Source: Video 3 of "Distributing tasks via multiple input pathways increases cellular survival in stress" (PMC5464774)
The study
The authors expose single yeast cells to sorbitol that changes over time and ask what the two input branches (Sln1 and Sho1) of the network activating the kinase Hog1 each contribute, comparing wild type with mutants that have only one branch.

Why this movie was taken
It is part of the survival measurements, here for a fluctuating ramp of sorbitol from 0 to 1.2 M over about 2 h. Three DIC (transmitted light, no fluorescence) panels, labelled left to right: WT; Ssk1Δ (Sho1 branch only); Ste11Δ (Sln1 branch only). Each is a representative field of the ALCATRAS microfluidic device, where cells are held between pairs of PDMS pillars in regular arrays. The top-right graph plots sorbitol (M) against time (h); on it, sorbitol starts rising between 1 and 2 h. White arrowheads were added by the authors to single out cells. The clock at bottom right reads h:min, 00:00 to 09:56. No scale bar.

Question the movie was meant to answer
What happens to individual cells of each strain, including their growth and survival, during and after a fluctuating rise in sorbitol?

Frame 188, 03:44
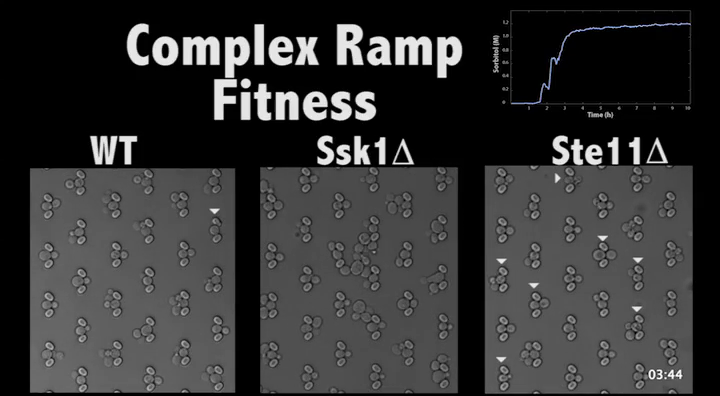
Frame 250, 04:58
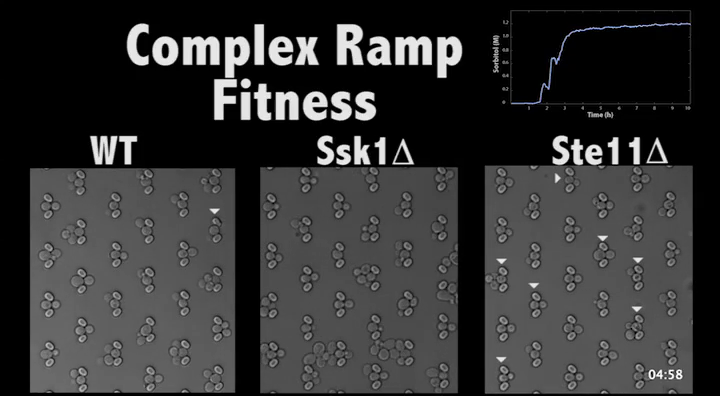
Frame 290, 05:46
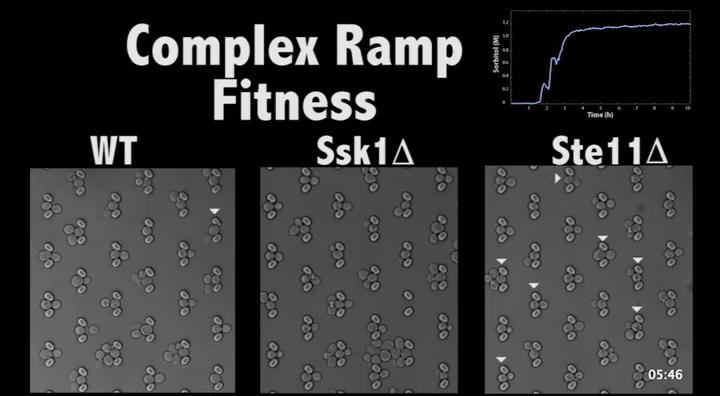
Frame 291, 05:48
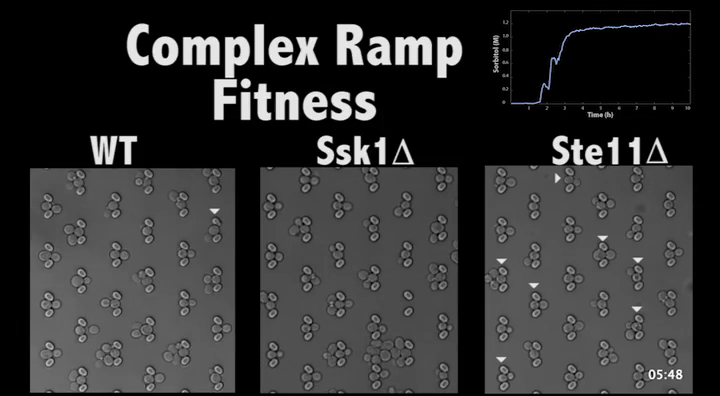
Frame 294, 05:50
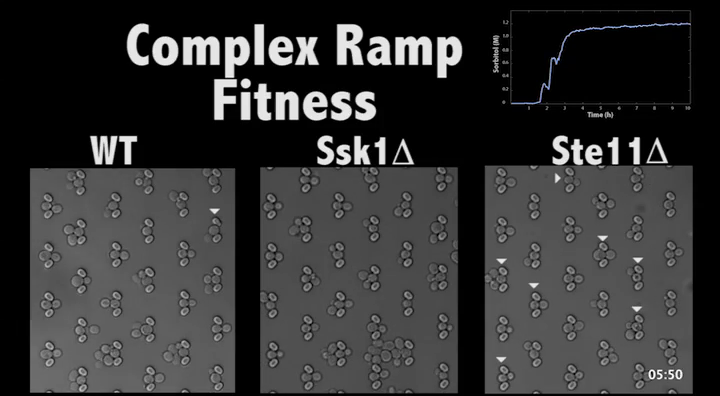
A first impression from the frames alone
Sln1-only cells survive the ramp, make one bud at the plateau, then stop while neighbours keep cycling. Seen: four arrowed mothers each start one bud at about 03:37-04:20, when sorbitol is already about 1.1 M. None starts another by 09:56, more than five hours later, although unarrowed mothers in the same field keep budding. Established: budding needs turgor and passage through Start, so these cells were not dead when the climb ended. Inference: the failure is delayed and all-or-none per cell. Hog1 output or glycerol may be enough for one bud but not for the combined mother and daughter volume, or the cell may arrest at G2/M or cytokinesis. Age or inherited state could decide which cells fail. The authors chose these cells with arrows, so the frequency cannot be read from this movie.

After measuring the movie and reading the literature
Some Sln1-only yeast divide, then stall with bud
Four of seven mutant yeast cells that the authors marked as arrested or dead had first divided and grown another bud in high sorbitol and only then stopped for over five hours, but the same kind of stall also occurs in a few wild-type cells and one-branch cells of the other kind.

The first reader saw four arrowed Sln1-only (Ste11-delta) mothers make one bud at the sorbitol plateau and stop. Enlarged time series confirm this for four of the seven arrowed traps, in one field. An older daughter leaves, a new bud grows (from a clear point in three; debris obscures the fourth), and nothing follows from 3.42-4.33 h to 9.93 h. The last bud enlarges for about one to five hours before levelling off. These mothers had therefore completed a separation in high sorbitol before stalling.

The contrast with cycling neighbours is weaker. Among right-side budders, seven of nine unarrowed Ste11-delta cells had waited three hours or more at the end, against one of eleven wild type; a censoring-aware test without the arrowed cells gives p=0.023. But in a shuffled-label scoring of left-side budders, one of six Ste11-delta and two of ten wild-type cells held a bud that long, with eight of 24 traps unscorable. Completed intervals are alike, 1.92 and 1.98 h. So I no longer claim that the whole mutant population slows; an excess of stalls over wild type is likely but uncertain.

The stall is not peculiar to Sln1-only cells. In Video 2 about three of ten arrowed traps, one wild type and two Ssk1-delta, make a bud after the step and hold it to the end; most Ste11-delta traps there keep budding. In Video 3 the trap under the wild-type arrow does the same. Automatic Ssk1-delta scores, though unreliable, also show long waits.

The paper calls arrowed cells arrested or dead and pools both in Figure 6, where Ste11-delta fails most in this ramp. It defines failure as never restarting growth or not resuming the cycle. Four cells did both before stopping, so the label covers delayed failures too. Nothing read plots when or with what bud cells stop. The authors propose excess glycerol, opposite to the first reader's shortage. Their own fluctuating-ramp data show higher Hog1 peaks in Ste11-delta but convergence by about two hours. This movie tests neither idea.

Hog1 can delay several cycle stages, and prolonged activation gives lasting arrest; cycles also slow before senescence. DIC cannot tell G2/M arrest, failed cytokinesis, failed separation or slow death apart. Division counts by trap side across the authors' full data set, then a nuclear marker and viability dye, would decide.

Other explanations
1. Population-wide slowing of later cycles in Ste11-delta (my earlier reading), about 15%. For: right-side waits are longer (p=0.023 without arrowed cells). Against: completed intervals equal WT (1.92 v 1.98 h); left-side cells do not differ.
2. Distinct all-or-none arrest in a subset of Sln1-only cells (first reader), about 15%. For: normal completed intervals followed by long waits; many left-side cells cycle. Against: waits of 2.5, 2.9, 3.0, 3.1, 3.2, 3.4, 3.6, 3.6, 5.1 h, then 5.6-6.5 h leave no clear gap (though movie end censors them); found in other strains.
3. Slow death after a last bud, about 8%. For: flat final area, dark centres. Against: no collapse in A, C, F; growth continues for hours. No viability dye.
4. Age, size or trap side, about 5%. For: A and WT (81,281) are large; right-left difference within Ste11-delta (p=0.04). Against: C, F, G are ordinary in size; right-side WT cells cycle.
5. Captured neighbour or missed buds, about 2%. Against: bud emerges from a point and grows continuously.

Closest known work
Nearest: PMC5464774 (opened), same cells scored as arrested or dead. Left as new: 4 of 7 arrowed Ste11-delta cells budded and separated in high sorbitol before stopping.
PMC4500851 (opened in passages): review; Hog1 delays G1, S and G2/M, and long-term activation gives sustained arrest, then apoptosis. Differs: no branch mutants in ramps, no stall after a completed division.
PMC9444243 (opened in passages): cell cycles slow before senescence in trapped mothers; no osmotic stress.
PMC7209309 (opened in passages): calcineurin prolongs Hog1 activity and arrest in CaCl2, dependent on Ssk1; sorbitol activation is brief.
PMC3273896 (search abstract only): sustained Hog1 activation causes death unless Sir2 is active.
PMC12491530 (opened in passages): ALCATRAS protocol; nothing on this.

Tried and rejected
Captured neighbours: rejected. Sln1-only specificity: rejected by arrowed WT and Ssk1-delta cells in Video 2 and WT holds in Video 3. Population-wide slowing, my first conclusion: withdrawn, because completed intervals equal WT and left-side cells do not differ. Automatic Ssk1-delta scoring: unreliable from crowding, but its result is reported because it goes against specificity. Template trap finding found only 18 traps, so coordinates were set by hand. Dark centres not interpreted: vacuole or focus.

